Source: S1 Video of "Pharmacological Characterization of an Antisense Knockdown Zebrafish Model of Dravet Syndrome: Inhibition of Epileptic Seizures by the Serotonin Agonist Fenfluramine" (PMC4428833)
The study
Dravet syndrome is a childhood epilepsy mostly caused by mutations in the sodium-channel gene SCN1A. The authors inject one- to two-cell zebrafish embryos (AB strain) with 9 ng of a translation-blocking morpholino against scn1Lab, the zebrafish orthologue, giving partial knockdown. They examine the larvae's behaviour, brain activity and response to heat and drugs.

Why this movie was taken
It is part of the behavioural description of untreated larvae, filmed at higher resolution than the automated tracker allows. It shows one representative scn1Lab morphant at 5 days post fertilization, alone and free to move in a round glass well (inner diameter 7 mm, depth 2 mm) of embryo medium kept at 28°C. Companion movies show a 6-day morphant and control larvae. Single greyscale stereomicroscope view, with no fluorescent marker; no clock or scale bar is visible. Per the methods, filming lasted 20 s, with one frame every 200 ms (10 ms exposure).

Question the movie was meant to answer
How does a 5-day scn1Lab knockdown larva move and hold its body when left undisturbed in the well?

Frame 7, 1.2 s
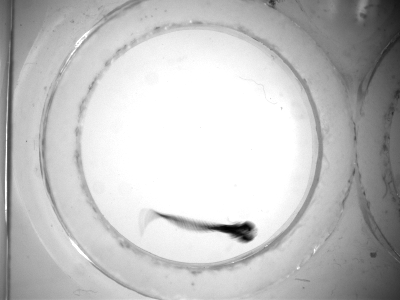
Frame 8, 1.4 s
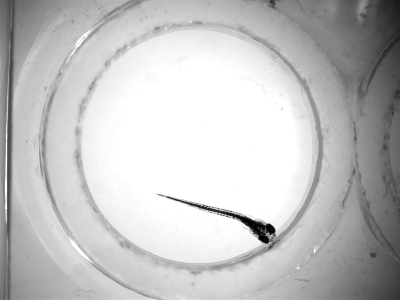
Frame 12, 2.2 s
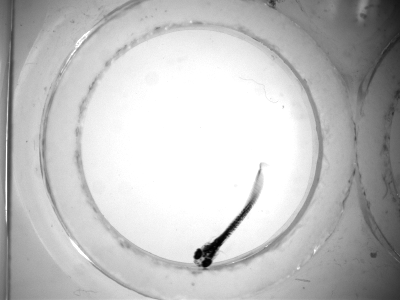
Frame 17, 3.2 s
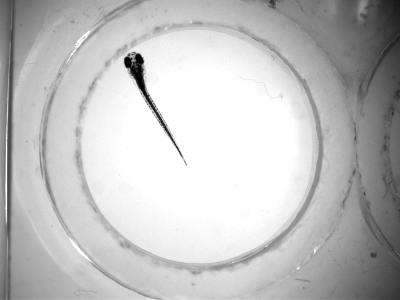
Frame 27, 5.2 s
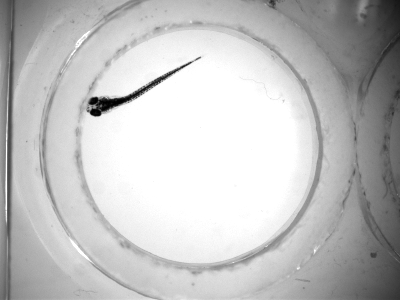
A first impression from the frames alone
The resting bend keeps one side and returns after turns in either direction. Frames and notes: the head deviates to the same side in essentially every rest, apparently the larva's right if the view is dorsal and unmirrored. It does so after left and right turns, at several wall angles, and with head and tail clear of the wall at 15.2-15.8 s. It weakens in strong beats (13.8 s) and deepens slowly without a beat, from about 23 to 29° over 17.2-17.8 s. Established knowledge: tilted larvae bend near the swim bladder as a righting reflex and hold the bend when the bladder is deflated (PMC10006170). Inference: this may be a held vestibular reflex, one-sided tone, or a flexible body curve. Roll alone does not explain about 12-17° when the trunk is nearly level (16.2-16.8 s).

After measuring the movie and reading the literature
Fish without swim bladders rest tilted and bent
In all 19 rests counted, one young fish with reduced scn1Lab held its head bent to the same side, and one of two unmodified fish without an air-filled swim bladder held a similar bend to the other side, so the bend may be a balance reflex in a tilted fish rather than an effect of the gene.

A larva without gas in its swim bladder tips over easily when it stops swimming. The S1 morphant shows one consequence. In 19 of 19 rests its head is turned to the same side of the trunk, apparently the right, by 13-26° on average. Nine of the turns between rests go one way and nine the other, with no effect on the bend (37), and neither the wall angle nor contact explains it (18). That part of the observation is confirmed.

Two other parts are not. The bend seems to deepen during rests (17/19), but without the first frame of each rest, when the tail may be settling, this falls to 12/18 and is not significant (37). Nor does it reliably weaken in beats: 7 of 17 such frames are below 10°, and two are above 30°.

The other movies narrow the cause. The bend is strong in 2 of 2 morphants, 1 of 2 uninflated controls and 0 of 2 inflated controls (17, 37). It is to the left in the bent control. So it does not require knockdown, but lack of gas alone did not produce it in the 5-day control (5°).

In S1 the bend is larger in rests with a wider-looking trunk (rho 0.86 and 0.81; 18, 27), as expected if the deep, narrow trunk has rolled, and paired stripes confirm a rolled trunk in the most bent frames (23). In the inflated 6-day control, small bends also go with width and change side with pigment asymmetry (17 of 23 rests in agreement; 37). In the bent control, one swim reduced bend and width together, but later the bend shrank while the width did not (37). I infer from the stripe that ends partway that the bend is toward the upper side in S1 and S4 (23).

The best explanation, about 50%, is the vestibular bend reflex, which PMC10006170 shows is held when a deflated fish stays tilted (19, 33). A vertical curve seen sideways (20%) or a lateral body curve with secondary roll (15%) can explain much of the same data. When the trunk looks level, the head vector still gives 13-18° but the eye line ranges from -1 to 21° (37), so a residual bend is uncertain. Cause is untested: no muscle signal, no front view, no imposed tilt.

The source paper reports a bent axis and poor balance in both morphants and uninflated controls, and in no inflated control (13). Its Figs 1-3 do not show the held side (14, 15, 38). What remains is a small, one-fish description of a probably known reflex, and a caution against reading this posture as seizure stiffening.

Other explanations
(1) A body curve in the vertical plane, seen sideways in a rolled fish (about 20% alone; may add to the reflex). For: predicts both scaling with width and side; fits 'slightly curved body axes'. Against: 13-18° remains in the narrowest rests by the head-vector measure (not by the eye line in all); S2 goes from 25 to 41° with little width change, 8.3 to 8.6 px (37), but it is densely pigmented.
(2) A fixed or flexible lateral curve, roll being secondary (about 15%). For: side never changes at rest (19/19) and residual; nothing here excludes a flexible curve. Against: bend varies 10-28°; nearly straight morphant in Fig 1B; S2 and S4 change within 20 s.
(3) scn1Lab-related one-sided tone or tonic seizure (about 12%). For: 2 of 2 morphants against 1 of 2 uninflated controls, and the largest bend is a morphant's. Against: one control has it; continuous, not episodic. Groups of two decide nothing.
(4) Passive bending at the wall (about 2%): no relation to incidence, present off the wall.
(5) Tracking or display artefact (about 1%): the same code gives near zero in 2 of 2 inflated controls, and the bend is visible by eye.

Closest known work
PMC10006170 (opened; 19, 33) is nearest: wild-type larvae tilted on purpose bend near the swim bladder toward the upper ear, more with greater tilt; with a deflated bladder they mostly fail to right and keep the bend while tilted. Left as new: only that a similar bend occurs untilted by the experimenter, at rest, on one side in 19 of 19 rests of one morphant. PMC4428833 (source, opened; 13, 24): same animals, bent axis without side or timing. PMC6829503 and PMC7058281 (passages opened; 28, 29): uninflated bladders in scn1Lab-deficient fish, nothing found on bend side. PMC5555352 (30) and PMC10281257 (35): passages opened, nothing on bend. The original didy mutant paper was not found (34).

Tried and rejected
Midline-only head axis (16): biased by wall and merged eyes, gave -9° in a straight inflated control; replaced by eye pairs (17). Eye area as roll: unreliable. Whole-pixel width (18): replaced by sub-pixel (27). Pigment asymmetry as absolute roll sign: offset in upright S5 (0.185), so used for change within S6 only. Slow deepening within rests: withdrawn as a general claim (12/18 without the first frame, 37). Bend abolished in beats: withdrawn (7/17 below 10°, some larger, 37). Turn direction and wall angle: no relation.

